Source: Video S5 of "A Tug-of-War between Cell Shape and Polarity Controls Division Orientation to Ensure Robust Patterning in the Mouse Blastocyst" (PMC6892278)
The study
The authors film mouse pre-implantation embryos and change the shape of cells or whole embryos to ask what sets the orientation of cell division. Two candidate cues are cell shape and the apical domain, a polarized region on the contact-free outer surface of outside cells.

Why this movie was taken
A whole 8-cell mouse embryo is flattened in a microfluidic compression device, to a height of about 20 µm and a diameter of about 110 µm, to alter the geometry of its cells, and filmed live by spinning-disk microscopy. Green is Ezrin-GFP (from injected mRNA), which marks the apical domain; it can also accumulate at the cleavage furrow during cytokinesis. Red is mT, a membrane marker. Single panel. The printed clock runs from -60 to 60, taken as minutes (images every 10 min, 13 frames); zero is probably cytokinesis, but this is not stated for this movie. Scale bar 10 µm.

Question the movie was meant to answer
When a cell divides in a compressed 8-cell embryo, how is the division oriented, and how is the Ezrin-marked apical domain distributed between the two daughters?

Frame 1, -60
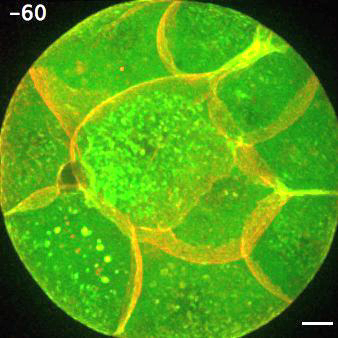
Each blastomere of an 8-cell mouse embryo normally compacts against its neighbours and polarizes. Contacts carry E-cadherin-based adhesion, while the contact-free surface builds an apical domain rich in microvilli, where Ezrin links membrane to actin. At the next division, the spindle's angle to that domain helps decide whether both daughters inherit it or only one. The apical domain may help steer the spindle, but so may cell shape, since spindles tend to follow a cell's long axis. Flattening the embryo changes that geometry and probably favours spindles lying in the plane of compression.

At -60 about ten cells are spread into a disc, so the third round of division has probably ended and the fourth begun. Two pairs of smaller rim cells share an Ezrin-rich contact, one of them a broad wedge; these are probably sisters just born, with Ezrin left from the furrow. A central cell, lying off the rim, is strongly polarized: Ezrin forms a dense, granular patch, consistent with clustered microvilli, on what is probably its free surface facing the device. The rim neighbour below a small fluid-filled gap carries only scattered coarse spots, some Ezrin-rich and some mT-rich, so its apical cortex may already be breaking up for mitosis. Spindles and cell-cycle stage cannot be read from these markers.

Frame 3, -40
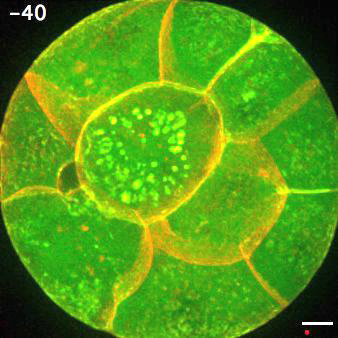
The central blastomere is rounding up and remodelling its apical surface, probably as it enters mitosis. Rounding comes first: by -50 its spread edge has drawn in to a smooth oval, and its footprint falls from about 1,800 to 1,550 µm² by -40, exposing more of the adjoining cell, as expected if the mitotic cortex stiffens and contacts yield. Ezrin changes more by -40, when the dense granular patch breaks into sparse, coarse spots, some ring-like, around a cleared centre. Microvilli may be collapsing or merging into bleb-like protrusions, perhaps as phosphorylation changes release Ezrin. Earlier work disagrees here: one account has the apical domain disappear at this division while elements of polarity persist (PMC5376319), another found Ezrin stable through mitosis (PMC2741596). The remnants still span much of the exposed surface. Spindle orientation remains unseen.

The neighbour below the fluid gap is further along. Its large spots fade by -40 and fine Ezrin granules gather near its outer end. Its outline also pinches on two facing sides: beside the gap, where frilled Ezrin-rich membrane appears, and at its contact with the next rim cell. This is probably an early cleavage furrow, though no partition crosses the cell yet.

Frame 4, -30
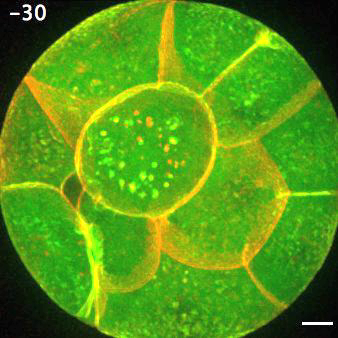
The neighbour below the fluid gap has divided, completing the furrow suggested by its pinched outline. Within ten minutes a new partition crosses it, rich in mT and especially Ezrin, as expected if the cytokinetic furrow recruits Ezrin; this enrichment is not evidence of an apical domain. Because the daughters lie side by side, the spindle probably lay mostly in the plane of compression. One daughter keeps the embryo's outer rim and fine Ezrin granules. The other is rounded, smooth and appears cut off from the rim. Their footprints, about 800 and 550 µm², suggest an unequal split, though surfaces above and below are unresolved.

The central cell rounds further and its Ezrin spots become fewer and smaller. Some remnants are now dominated by mT, suggesting that Ezrin is leaving membrane protrusions that persist. It has no furrow, consistent with mitosis before cytokinesis.

The two likely sister pairs on the opposite side support the furrow reading. Their shared contacts are straight, and the broad Ezrin wedge between one pair has been shrinking since -60, as expected when a furrow matures into an ordinary cell contact.

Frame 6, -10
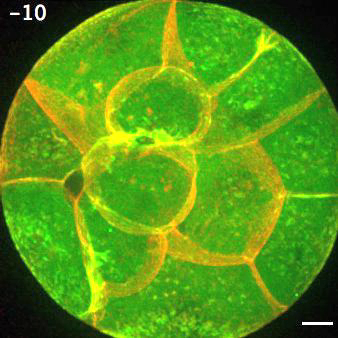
The central cell has now divided, with its two daughters lying side by side in the flattened plane. At -20 it was still whole and losing Ezrin spots. By -10 it has lengthened along the division axis, narrowed across it and formed a partition, so anaphase and furrowing fell within this ten-minute gap. The undivided cell was nearly round in this plane, about 45 by 41 µm but confined to about 20 µm in height, and it divided roughly 40° from its slight long axis. Its shape may therefore have kept the spindle from standing upright without dictating its in-plane angle.

Ezrin is now concentrated in a frilled band at the partition, around a small dark pocket, probably fluid between the daughters. This is mainly furrow recruitment, so it does not show how the apical domain was shared. A few mT-rich remnants lie over each daughter, suggesting both received part of the former apical surface, although little Ezrin remains there.

The neighbour's daughters are already diverging. By -20 the one on the rim is regaining dense Ezrin granules while its sister stays smooth, so an in-plane division can leave unequal Ezrin. Their partition is losing Ezrin along its inner stretch, supporting a transient cytokinetic enrichment.

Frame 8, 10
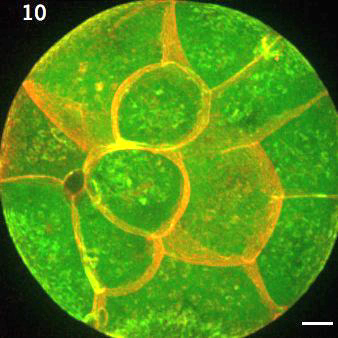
Both daughters of the central cell are rebuilding Ezrin-rich cortex over their exposed surfaces as they leave mitosis. By 0, fine Ezrin granules and short ridges have returned to each, and by 10 they are denser, especially in the lower daughter. There they cluster toward the sister contact and fluid gap, around surviving mT-rich remnants, leaving the far side smoother. This fits Ezrin reloading onto inherited apical membrane as mitotic inhibition lifts, though new assembly or Ezrin on vesicles beneath the surface cannot be excluded. Together with the in-plane division, it favours both daughters inheriting apical domain, perhaps not in equal amounts.

The furrow meanwhile becomes a cell contact. Its Ezrin frill and pocket have gone by 0, leaving a flattened interface with Ezrin concentrated at one end, probably a late cytokinetic remnant. The earlier-dividing neighbour's partition also keeps losing Ezrin, while its inner daughter, seemingly cut off from the rim, shows only faint, scattered granules.

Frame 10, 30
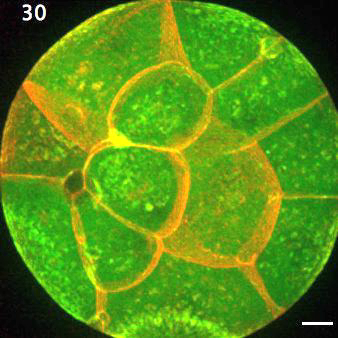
Both central daughters are consolidating new Ezrin-rich apical patches, strengthening the case that this in-plane division gave apical membrane to each. By 20, the lower daughter's coarse clusters give way to a finer, more even mesh reaching away from the sister contact, and by 30 the upper daughter holds a comparable central patch. Each keeps a smoother, Ezrin-poor margin, as expected if microvilli reassemble within a bounded domain. The earlier hint of unequal sharing is therefore weaker, though inheritance and fresh assembly still cannot be separated.

The daughters have only begun to re-adhere. Their overall roundness has hardly changed since 10, but the lower one's outer contact broadens into a sloping mT band, from about 3 to 4 µm between 20 and 30, probably as the cortex softens and adhesion spreads. Ezrin at the sister contact draws into a wedge at one end, perhaps retained midbody or folded membrane rather than apical domain.

A rim cell's Ezrin sharpens into a dense crescent. The earlier-dividing neighbour keeps its contrast: the rim daughter is densely covered with Ezrin granules, while the inner one remains sparsely labelled.

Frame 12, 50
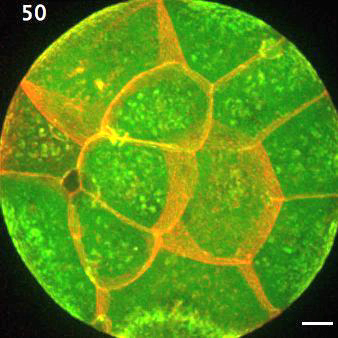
Both central daughters keep their Ezrin-rich domains while spreading and re-adhering, which strengthens the case that this in-plane division left two polarized cells. Between 30 and 50 their fine Ezrin mesh resolves into coarser, separate spots, a few ring-like in the lower daughter, across most of each exposed surface. Microvilli are probably regrouping into clusters, though vesicles just beneath the surface could look similar. Ezrin-poor margins persist, so the domains remain bounded.

Contacts are remodelling steadily. The lower daughter's outer mT band widens at each step, implying a longer, more oblique contact with its neighbour, as expected if adhesion expands during recompaction. The upper daughter also becomes broader and more angular. At the sister contact, the Ezrin wedge shrinks into a small knot with finger-like extensions, favouring folded or protrusive membrane, with a midbody remnant still possible.

The earlier inner daughter now shows somewhat clearer Ezrin spots but no dense patch, so its polarity remains uncertain.

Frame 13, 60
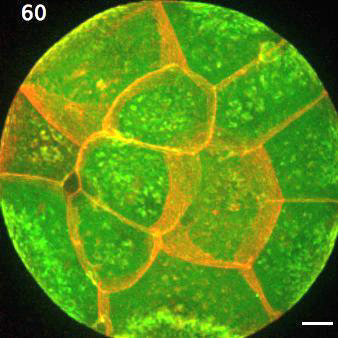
Both central daughters end the movie polarized and largely re-adhered, an hour after a division in the flattened plane. Each keeps a dense Ezrin domain with a poorer margin, so the recovery has lasted well beyond mitotic exit. Together with the mT-rich remnants seen on both sides at division, this favours shared apical membrane, though it cannot separate inheritance from fresh assembly.

The sister contact is maturing: its Ezrin knot and fingers flatten into a thin junctional streak, which suits resorbed membrane folds or a cleared midbody remnant. Adhesion is probably still spreading, as sloping mT bands on the outer sides of both daughters reach roughly 10 µm and the fluid gap stays small and angular.

The neighbour's daughters remain unequal. The rim daughter's Ezrin grows denser, while the inner one changes little, holding a loose central scatter of spots. Being cut off from the rim need not make that cell an inside cell, since it may have a free surface against the device. The rim cell across the fluid gap now carries conspicuous coarse, ring-like spots, like those the central cell showed on entering mitosis, but it has not rounded up or furrowed.

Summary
Blastomeres build an Ezrin-rich apical domain on free surfaces and adhere elsewhere; at division, spindle angle helps decide which daughters inherit that domain. At -60 the flattened embryo had about ten cells, including two likely sister pairs whose contacts then lost Ezrin. Its central cell carried a dense Ezrin patch, probably facing the device. It rounded from -50, and by -40 the patch had broken into coarse spots that kept declining to -20, probably as mitosis dismantled microvilli. A neighbour, already spotted at -60, pinched at -40 and was divided by -30, with transient Ezrin enrichment at its partition. Its rim daughter regained dense Ezrin from -20; the inner one stayed sparse to 60. The central cell divided between -20 and -10, leaving daughters side by side in the flattened plane and Ezrin concentrated between them. Fine Ezrin granules returned to both by 0, denser in the lower one at 10, and each held a bounded patch by 30. The furrow became a cell contact, its Ezrin shrinking to a thin streak by 60, while the daughters grew angular and their outer contacts broadened to about 10 µm, consistent with renewed adhesion. Both remained polarized at 60.

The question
The movie answers this partly. Orientation is clear: both followed cells divided in the plane of compression, leaving side-by-side daughters. Within that plane, each divided roughly 40° or more from its long axis, so flattening seems to exclude upright spindles more than it sets their angle. The spindle is unlabelled and height unresolved, so exact tilt is unknown. Distribution is less certain. Both central daughters carry remnants at -10 and comparable Ezrin patches from 30 to 60, favouring a shared apical domain. The neighbour's daughters end unequal, so in-plane division does not guarantee equal Ezrin, though the rim may add free surface to one. Most cortical Ezrin had disappeared before cytokinesis, so inheritance cannot be separated from fresh assembly, and furrow Ezrin must be excluded. In the companion movie of isolated 8-cell blastomeres, the compressed one left Ezrin on both daughters and the uncompressed one mainly on one. That agrees with a shape effect, but so few divisions cannot show that shape overrides the apical domain.

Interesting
1. Coarse Ezrin spots, some mT-rich, preceded both followed divisions: in the neighbour at -60 and the central cell from -40. They may be collapsing microvilli, blebs or vesicles. They are not specific to mitosis, since ring-like spots also appear in the lower central daughter at 50 and, by 60, in a rim cell that has not divided. Filming F-actin, phospho-Ezrin and an apical marker such as Pard6 with chromatin would test whether polarity proteins leave too.

2. The neighbour's inner daughter was smooth at -30 and gained a loose central scatter of Ezrin spots, but remained far sparser than its rim sister. It may be apolar, or polarizing weakly on a surface touching the device. Confidence is moderate for the inequality and low for its cause, because depth is unresolved. Three-dimensional imaging, followed by Pard6 and later Cdx2 or YAP staining, could test this.

3. A rim cell that did not visibly divide concentrated Ezrin into a crescent by 30, which by 60 bordered a poorer centre. Its apical domain may be maturing into a ring, though curvature at the edge could exaggerate this. Confidence is moderate that Ezrin concentrated, low for a ring. F-actin and Pard6 imaging with depth could distinguish these.

